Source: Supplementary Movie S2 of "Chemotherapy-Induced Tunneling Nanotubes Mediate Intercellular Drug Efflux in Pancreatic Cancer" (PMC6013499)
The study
The authors grow pancreatic and ovarian cancer cell lines in culture, expose them to the chemotherapy drug doxorubicin, and examine tunneling nanotubes (TNTs: long, thin, actin-based protrusions, under about 1 µm wide, that do not adhere to the dish and can link cells).

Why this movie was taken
It is the ovarian cancer experiment. SKOV3 cells (drug-resistant) were treated with doxorubicin and co-cultured with untreated A2780 cells (doxorubicin-sensitive). Red is the drug's own fluorescence; grey is the transmitted-light image. No marker separates the two lines; only SKOV3 was given drug. Single panel, wide-field, 20x fields, at 37 °C and 5% CO2, after 12 h for cells to settle. The paper states one image every 15 min for 24 h; the printed clock runs from 00:00 to 12:20, probably hours:minutes, so the exact interval is unsure. No scale bar.

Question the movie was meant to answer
Where is the doxorubicin signal over time, does its distribution among cells change, and how do the cells behave meanwhile?

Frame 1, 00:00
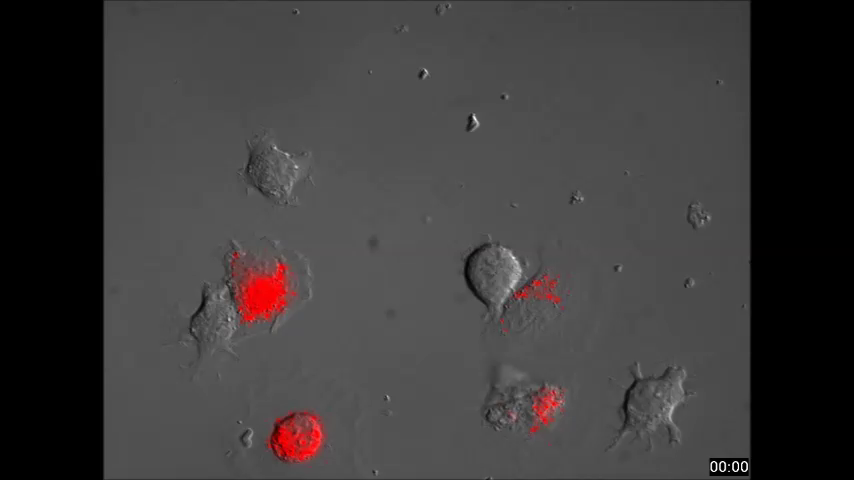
This is a sparse co-culture in which drug-loaded SKOV3 cells sit beside A2780 cells that were never dosed, so any route carrying doxorubicin between them could expose the sensitive line to it. Doxorubicin enters cells by diffusion and kills mainly by intercalating into DNA and poisoning topoisomerase II. It is also a weak base, and in other resistant cells it becomes trapped in acidic lysosomes or is pumped out. Drug could reach a neighbour through nanotubes, shed vesicles, direct contact or the medium.

At the start, the drug is unevenly held: four cells carry signal and four show none above the display threshold. The brightest spread cell packs it into a dense central mass fringed by puncta, while two others hold only scattered puncta to one side, which suggests vesicular storage, probably lysosomal. Nuclear drug can't be excluded, because DNA binding quenches its fluorescence. The loaded cells are probably SKOV3, but a dark cell could be A2780 or a weakly loaded SKOV3.

The brightest spread cell already abuts an unlabelled neighbour, and a rounded unlabelled cell touches a sparsely loaded one. Another loaded cell is round, either dividing, poorly attached or dying. Cells extend short peripheral processes, but I see no clear nanotube bridging two cells.

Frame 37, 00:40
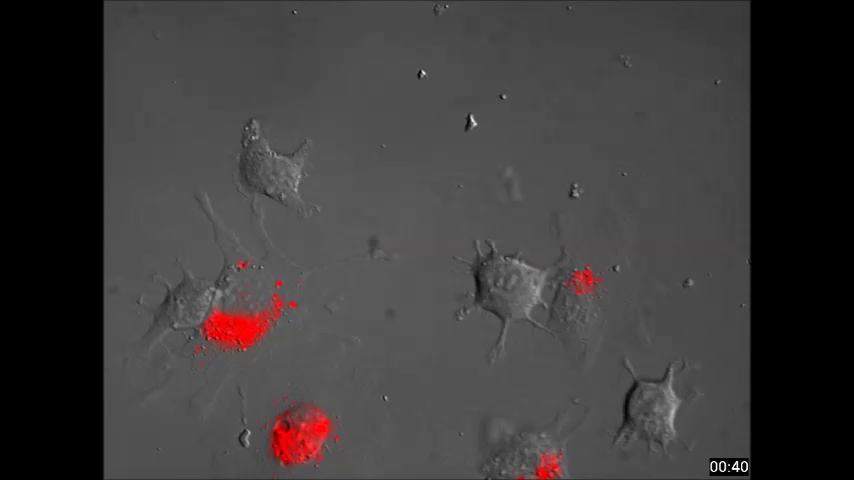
The loaded cells are rearranging their drug stores internally, with no visible sign yet of drug passing to a neighbour. In the brightest cell, the dense mass shifts over 40 minutes into a crescent against a clear, rounded region, probably the nucleus, while separate puncta lie farther out. This fits drug-filled lysosomes clustering beside the nucleus, with some carried outward, probably along microtubules. The abutting cell stays below threshold even though the crescent now lies along their border.

The rounded loaded cell becomes less regular, and puncta appear just beyond its obvious edge. They could be in a lamella too thin to see or in shed vesicles.

The unlabelled cells are actively remodelling: the formerly round one flattens and extends several processes, some reaching its loaded neighbour, so its rounding was reversible. Long, thin extensions now run between the upper unlabelled cell and the bright pair. None carries detectable drug, and whether they are nanotubes, retraction fibres or adherent protrusions is unclear.

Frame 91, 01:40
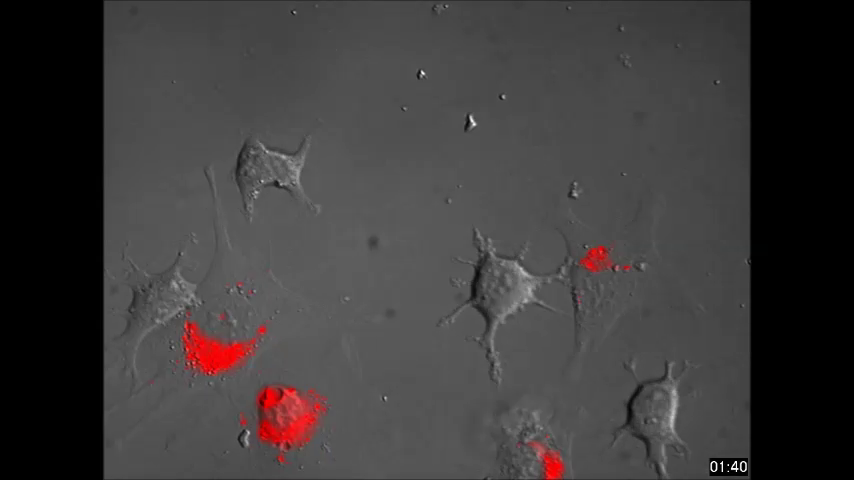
The loaded cells keep sorting drug into a compartment beside the nucleus, while their contacts with unlabelled cells are remade without detectable transfer. The brightest cell's crescent tightens around a now clearer rounded nucleus that is largely free of signal, strengthening the case for clustered lysosomes, though quenched nuclear drug remains possible. The formerly rounded loaded cell shifts toward it and now shows a paler centre with puncta around its margin, probably as it spreads, which makes death less likely for now.

The abutting unlabelled cell pulls away, narrowing their contact, yet stays below threshold. The extensions I described near the upper cell now look like adherent processes of the bright cell: one rises from its broad lamella to a free, widened tip, while the other thins and withdraws.

On the other side, an unlabelled cell keeps a process on its spreading, loaded neighbour. A few puncta lie along that neighbour's facing edge, but none is visible in the process or beyond it.

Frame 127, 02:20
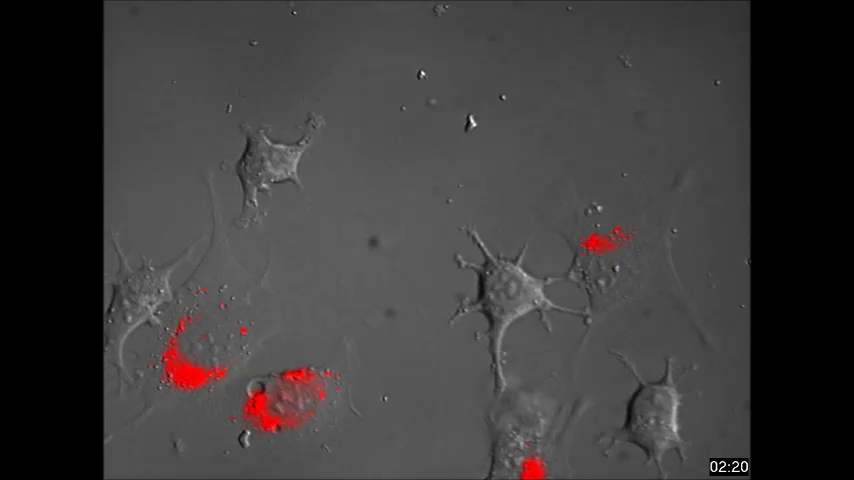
The once-rounded loaded cell is reattaching and flattening, which uncovers how it stores drug. Mostly in the first 20 minutes it elongates, and its bright mass opens into a patchy ring around a nucleus with nucleolus-like bodies. That suggests a perinuclear vesicle pool like its neighbour's and argues against death for now. Weak, diffuse signal remains over its nucleus: either DNA-bound drug or blur from vesicles above and below it. A clear, drug-free vacuole or bleb bulges at one end.

In the brightest cell, the crescent extends along one side of the nucleus. Many surrounding granules carry no detectable drug, so loading is selective.

The central unlabelled cell now touches its loaded neighbour with two processes and extends a third to, or nearly to, the blurred loaded cell below. These thick, tapering arms look adherent rather than nanotube-like. None carries visible drug, and the neighbour's edge puncta have disappeared, so contact alone hasn't produced detectable transfer.

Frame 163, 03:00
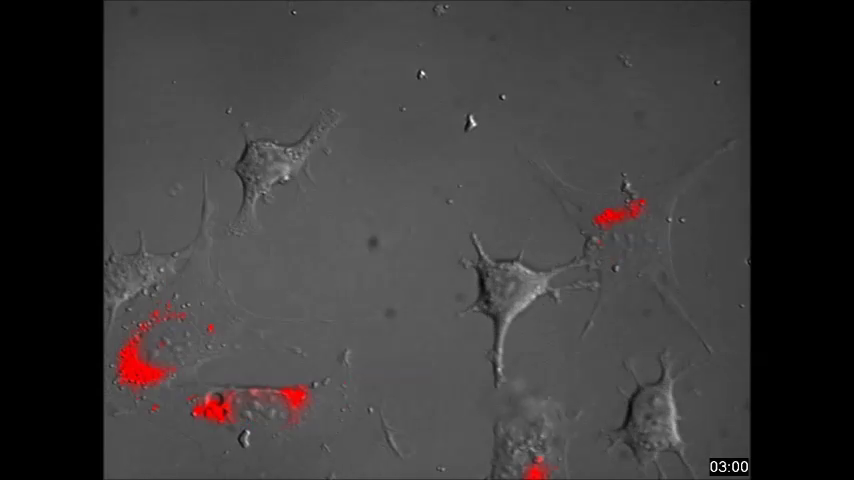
The two most heavily loaded cells are migrating and take most of their drug with them, so the signal's shift reflects cell movement rather than exchange. The brightest cell advances toward its unlabelled neighbour, its crescent still flanking the nucleus, while fine fibres stretch out behind it, probably retraction fibres rather than nanotubes. That neighbour also shifts away and stays below threshold.

The reattached cell elongates along a straight, probably tension-bearing edge. Its drug ring opens into two clusters at opposite ends of the nucleus, and the haze over the nucleus fades, favouring overlying vesicles over DNA-bound drug. An isolated bright spot appears between the two loaded cells at 02:40 and is weaker by 03:00; whether it is shed or inside a thin lamella is unclear.

The loaded cell beside the central unlabelled cell extends long processes, and its drug cluster moves away from their contact. One small punctum lies near the contact, but none is visible in the unlabelled arms.

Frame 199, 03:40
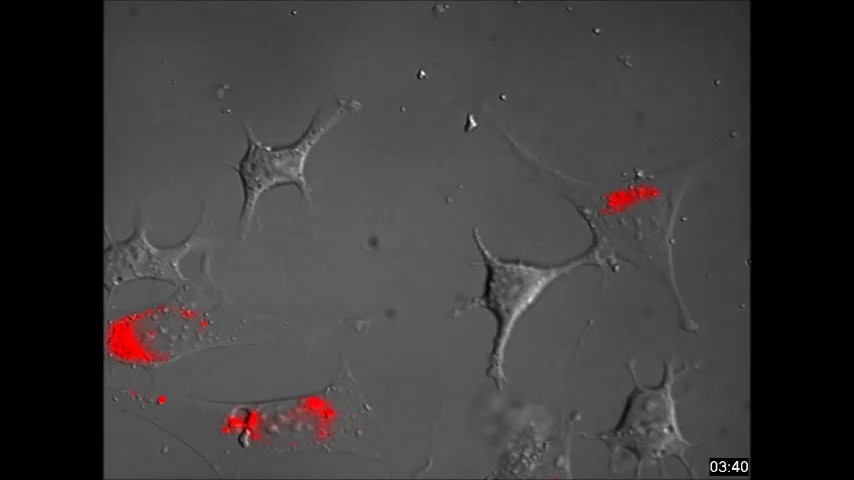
The loaded pair is separating, and the contact between the brightest cell and its unlabelled neighbour is breaking down too, again without visible drug transfer. By 03:20, tapered gaps bounded by smooth, concave edges open on both sides of the brightest cell. This suggests contractile edges pulling cells apart, leaving the neighbour attached by little more than one corner. The brightest cell carries its crescent away with it.

The isolated spot persists and is joined by weaker ones in a row of unlabelled granules. They lie between faint cell edges, which favours vesicles inside the spreading cell's thin lamella over shed drug, though ownership remains uncertain.

The central unlabelled cell consolidates its contact: its two arms give way to one smooth, apparently taut arm meeting its loaded neighbour's edge. That neighbour keeps its drug beyond the nucleus from the junction, and the arm stays dark.

The lower loaded cell's signal leaves with its movement out of view, so this isn't evidence of drug loss.

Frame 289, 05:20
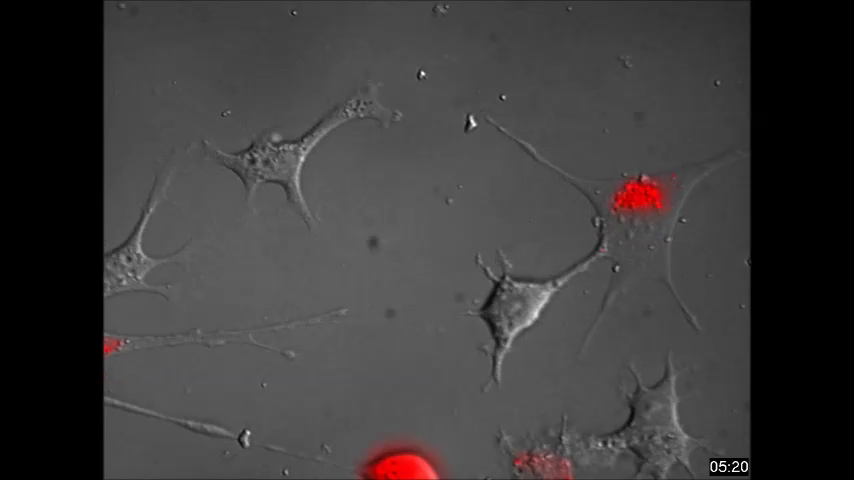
The two most heavily loaded cells complete their separation by migrating out of their trailing ends, taking nearly all their drug along. The brightest cell's lamella collapses into a forked tail carrying no visible drug, and its contact with the unlabelled neighbour is lost without detectable transfer.

The spreading cell draws out a long tail in the opposite direction, then rounds abruptly in the last 20 minutes. Its intense, hazy signal probably reflects greater cell thickness; detachment, mitosis and early death all remain possible. The isolated spot rides in or on this tail and shifts back and forth, supporting my view that it belongs to this cell, until it is no longer visible at 05:20.

The lower loaded cell's signal returns, confirming that it had only moved. A granular bridge now joins it to an unlabelled cell, without visible drug beyond the loaded side.

The central junction persists. Its loaded cell gathers drug into a rounder cluster, but faint puncta now appear at the junction; which cell holds them is unresolved, so they are only candidates for transfer.

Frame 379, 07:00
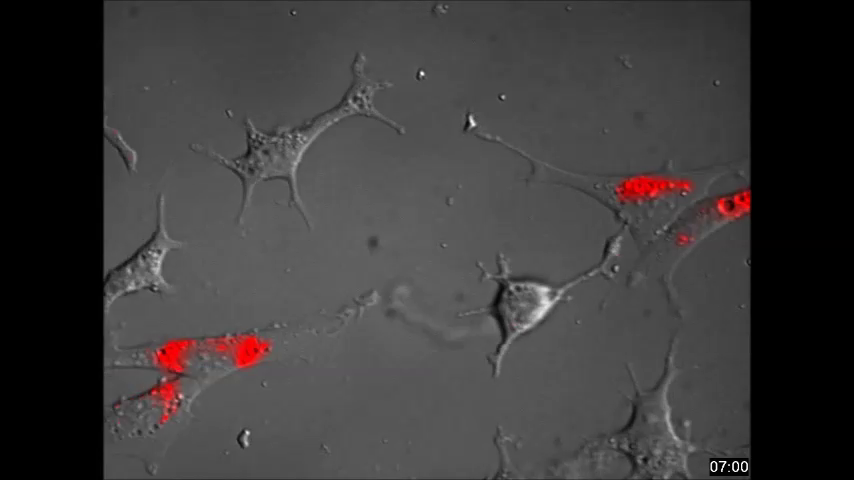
The central unlabelled cell gives the first candidate for drug transfer. By 05:40 puncta brighten at its junction with the loaded neighbour, and a separate punctum appears in its previously dark body. The body spot stays clear to 06:20, then fades to a trace still present at 07:00. As the contact narrows, signal also sits in the arm's swollen tip and dwindles there. Vesicle uptake across this contact could explain it. I see no punctum travel along the arm, but images 20 minutes apart would miss a quick crossing. The neighbour's signal area also swells by about 70% at 05:40, and a fainter spot shows at 06:00–06:20 in the brightest cell's former unlabelled neighbour, so a focus or display change may have lifted weak pre-existing drug into view. The arm thins to about a tenth of the body's width; without a scale or adhesion test, a nanotube is neither shown nor excluded.

The brightest cell reverses along its former tail, its drug returning as two clusters flanking the nucleus. A second loaded, vacuolated cell comes to lie against it, perhaps the rounded cell recoiled, though its track is broken. At 06:40 a short link between them carries signal, so these loaded cells may exchange drug.

Another loaded cell migrates in beside the central cell's neighbour, so added signal there is arrival, not transfer. The lower loaded cell leaves, and its unlabelled partner shows no signal.

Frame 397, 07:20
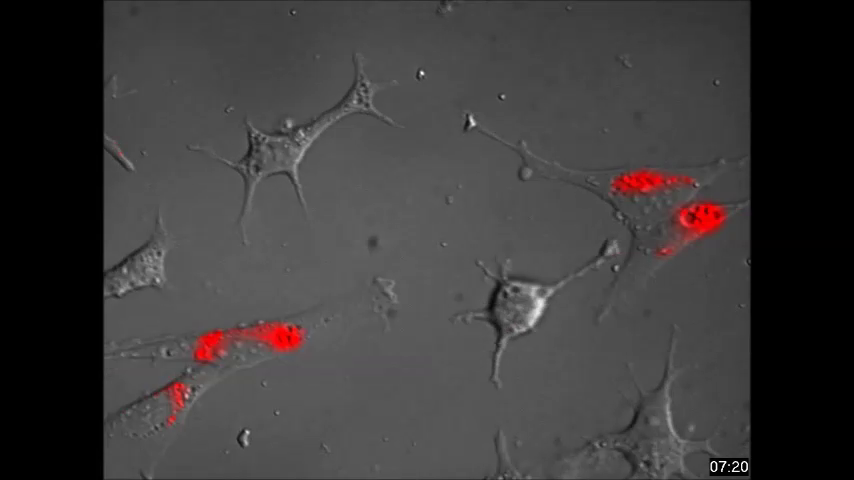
The junction that gave the only candidate transfer has now broken. The central unlabelled cell's arm pulls back from its loaded neighbour and ends in a blunt, free club, leaving a clear gap. Only a trace of signal remains at the club, and the spot in the body is barely above the limit of detection, so if drug did cross, little is still visible. Retraction of the process after losing its anchorage explains this; whether the arm was ever free of the dish, as a nanotube would be, can't be judged.

The brightest cell keeps migrating along its former tail path, drawing out thin, dark trailing strands. Both drug clusters advance together, still joined by a band along one edge, so the store is carried with the cell body rather than dispersed. Its loaded companion stretches alongside, and the link that carried signal between them is gone, leaving separate drug pools. The brightest cell's former unlabelled neighbour is shortening its long process.

The newly arrived loaded cell moves further in beside the central cell's neighbour, its main drug mass enclosing dark, probably drug-free vacuoles. The neighbour's long process gains a rounded swelling, also without visible drug.

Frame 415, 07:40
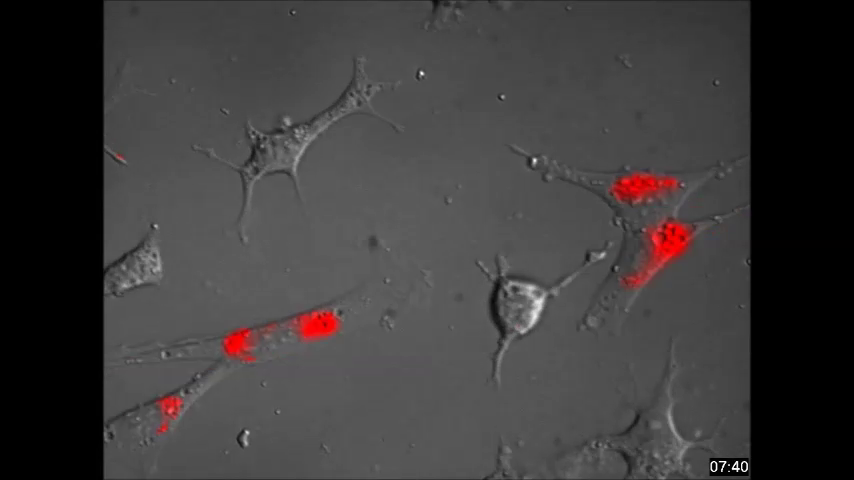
The loaded cells are still moving their drug stores as intact packages, while several cells pull in their processes. In the brightest cell, both clusters advance together with the cell body, but the band joining them thins to scattered puncta. The vesicle pool is therefore probably being sorted to the two ends of the nucleus. Its companion now narrows to a tapered arm against the brightest cell's rear, and the drug there stays well back from that contact, giving no sign of exchange.

The central cell's former loaded partner partly retracts its long process and hauls inward a particle that its tip had been touching on the dish. Adhesion to the particle coupled to inward actin flow could do this. The process carries no detectable drug. The loaded cell beside it shifts its drug mass toward a broad lobe extending near the central cell.

The central cell withdraws some side processes and rounds further. Its club lies close to that lobe and is dark, but a faint spot persists in its body where the earlier punctum sat, so the candidate drug has not simply vanished. The brightest cell's former unlabelled neighbour loses its long process and shrinks into a compact body.

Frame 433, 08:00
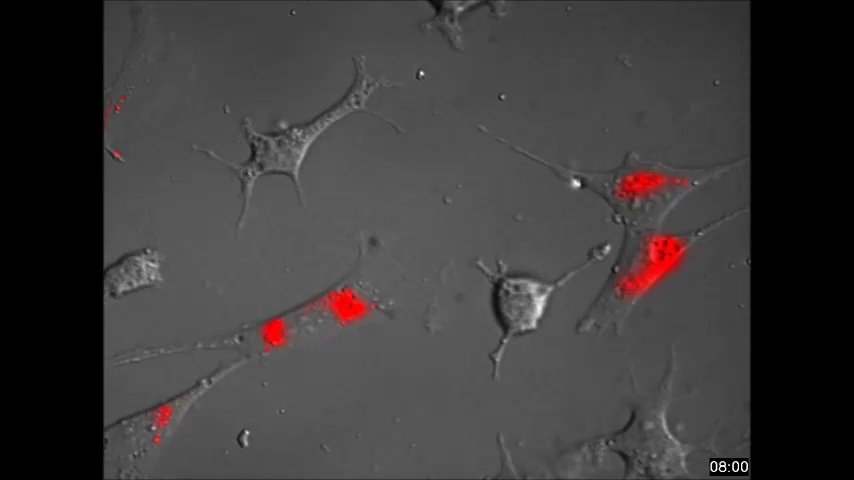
The brightest cell is still migrating along its former tail path, carrying its drug as two compact packages that flank the nucleus. Its front broadens and sends out a curved process, with a punctum just ahead of the leading cluster, while its broad tail narrows to a strand. The companion's arm stretches and thins but still meets the brightest cell's rear. Faint puncta may enter the arm's base, yet the main store stays back and nothing visibly crosses.

The central cell's former partner draws the captured particle closer to its body while a thin, straight extension pushes outward beyond it, so inward surface transport and outward growth run together in one process. The extension looks nanotube-like, but its tip is free and it carries no visible drug.

The loaded cell below that partner fills its elongated store along one edge, probably by moving vesicles into the lobe. The central cell's nearby club stays dark, while the faint spot in its body moves with the body, so it probably lies in or on the cell. The brightest cell's former unlabelled neighbour is now compact and granular. Scattered puncta at the far border belong to a faint, spread cell entering view, so they are probably arrival, not transfer.

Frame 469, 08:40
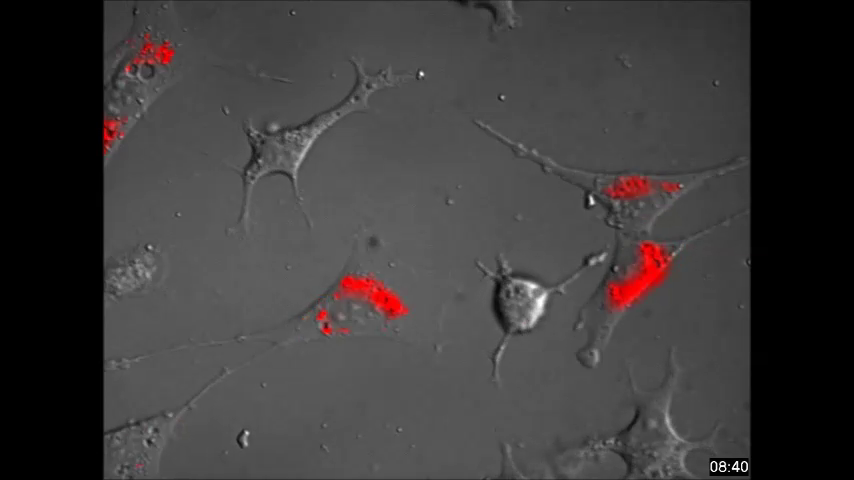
The brightest cell is repolarising as it migrates, shifting most of its drug store toward its front. The leading cluster spreads into a broad crescent along the nucleus while the rear one breaks into a few puncta. Vesicles were probably moved around the nucleus, though nuclear rotation could contribute.

The brightest cell and its companion move apart, drawing the arm between them into a long, thin strand. In other cells, nanotubes can form this way, but adhesion to the dish can't be judged here and the strand carries no visible drug. The companion's puncta scatter, then nearly vanish as its body shifts toward the field edge, so loss from view is likelier than export.

The far-border cell enters with two drug pools and vacuoles, confirming arrival. The brightest cell's former unlabelled neighbour, after withdrawing its processes, suddenly loses height and relief between 08:20 and 08:40. It leaves a flat, granular patch with a ragged edge, more like membrane failure than spreading, so it is probably dying, without detectable drug.

The central cell's club stays dark as the adjacent loaded lobe narrows to a bulb-tipped tail, but the faint spot in the central cell's body is still there, three hours after it first appeared. The partner's captured particle now rests against its flank.

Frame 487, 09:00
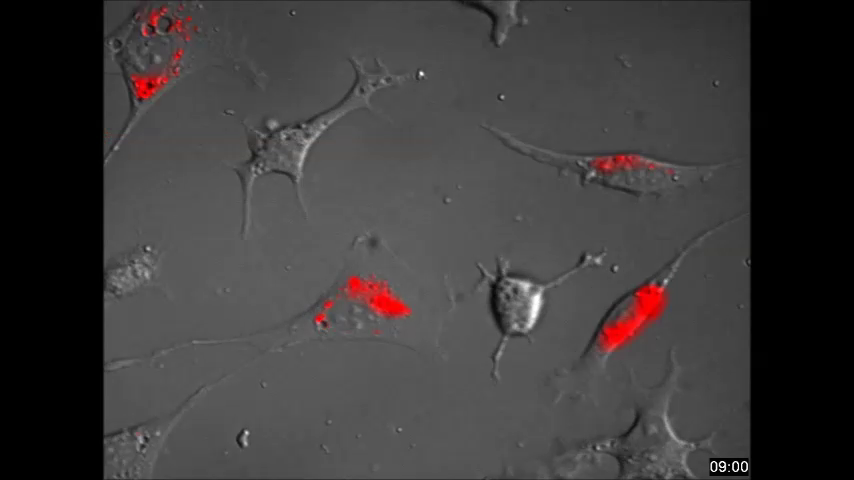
The two loaded cells beside the central cell have broken their mutual contact, and each keeps its own drug store. The lower one draws its body into a compact spindle and advances away from its partner, so its long strand toward the field edge is now its rear. At the opposite end, a ragged, thin lamella fans out toward the star-shaped unlabelled cell, without clear contact or visible drug. I called that end a tail; it now looks like the leading process. The granule left beside the central cell's club carries no signal.

The former partner also narrows into a spindle as its contact is lost. Its store becomes patchier and weaker, probably through vesicle dispersal or a focus change, since no neighbour gains signal. In the central cell the faint spot is no longer detectable; dilution, degradation, a move out of focus or release into the cytoplasm could each explain that.

The brightest cell keeps its drug crescent toward its front, where a thin, drug-free lamella spreads. Its former unlabelled neighbour stays a flat, granular patch, with no new processes, which favours death. The far-border cell moves further in, its drug divided between vesicles around vacuoles and a compact pool across the nucleus.

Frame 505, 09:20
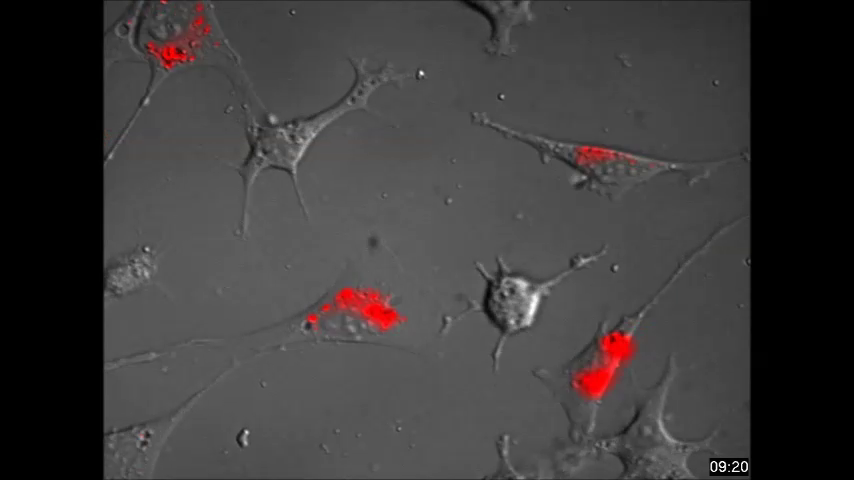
The loaded cell near the central cell is migrating toward the star-shaped unlabelled cell, creating a new opportunity for contact but no visible transfer. Its body advances along the leading process, whose tip now reaches or overlaps the star-shaped cell's margin, while the trailing strand lengthens behind. As the cell broadens, its drug store separates into two dense pools joined along one edge of a paler area, probably the nucleus. This repeats the perinuclear sorting seen in the brightest cell, and the leading tip carries no visible drug.

The far-border cell now extends a fine, straight process to, or nearly to, the upper unlabelled cell. It looks nanotube-like, but whether it adheres to the dish can't be judged, and both process and recipient stay dark. Its own drug remains in perinuclear puncta as the body shifts toward the field edge.

The central cell's club narrows into a finger and an opposite process becomes clearer, so it is still probing its surroundings, without detectable drug.

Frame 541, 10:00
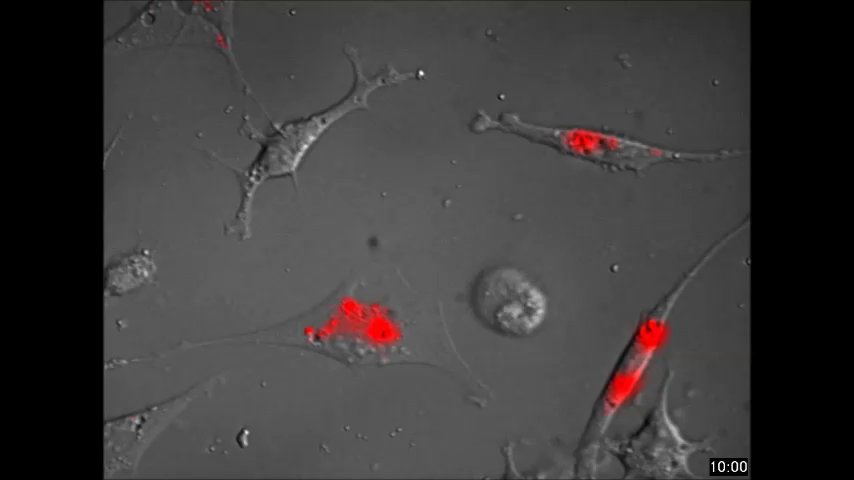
The central unlabelled cell, the strongest candidate recipient of drug, is dying. Within 20 minutes its processes disappear and its body breaks into clustered blebs. By 10:00 the blebs are replaced by a smooth, swollen, pale balloon with granular material packed to one side. The blebbing fits apoptotic actomyosin contraction, and the ballooning suggests that the membrane then failed, as in secondary necrosis, though a directly lytic death is possible. Its drug spot lasted about three hours and was last detected at 08:40, one hour before the blebs, so the order fits drug killing a sensitive cell but does not prove it. No doxorubicin is visible in the dying cell, another unlabelled cell has probably died without lasting signal, and drug from the medium, a quenched nuclear dose or unrelated stress would look the same. I took its rounding and changing processes for probing, but they were probably partly early retraction.

The neighbouring loaded cell narrows into a spindle, its two drug pools capping the nucleus, and keeps touching the star-shaped cell, which stays dark. The far-border cell's strand still reaches the upper unlabelled cell. A drug punctum now sits at its base, but none is visible along it or in the recipient.

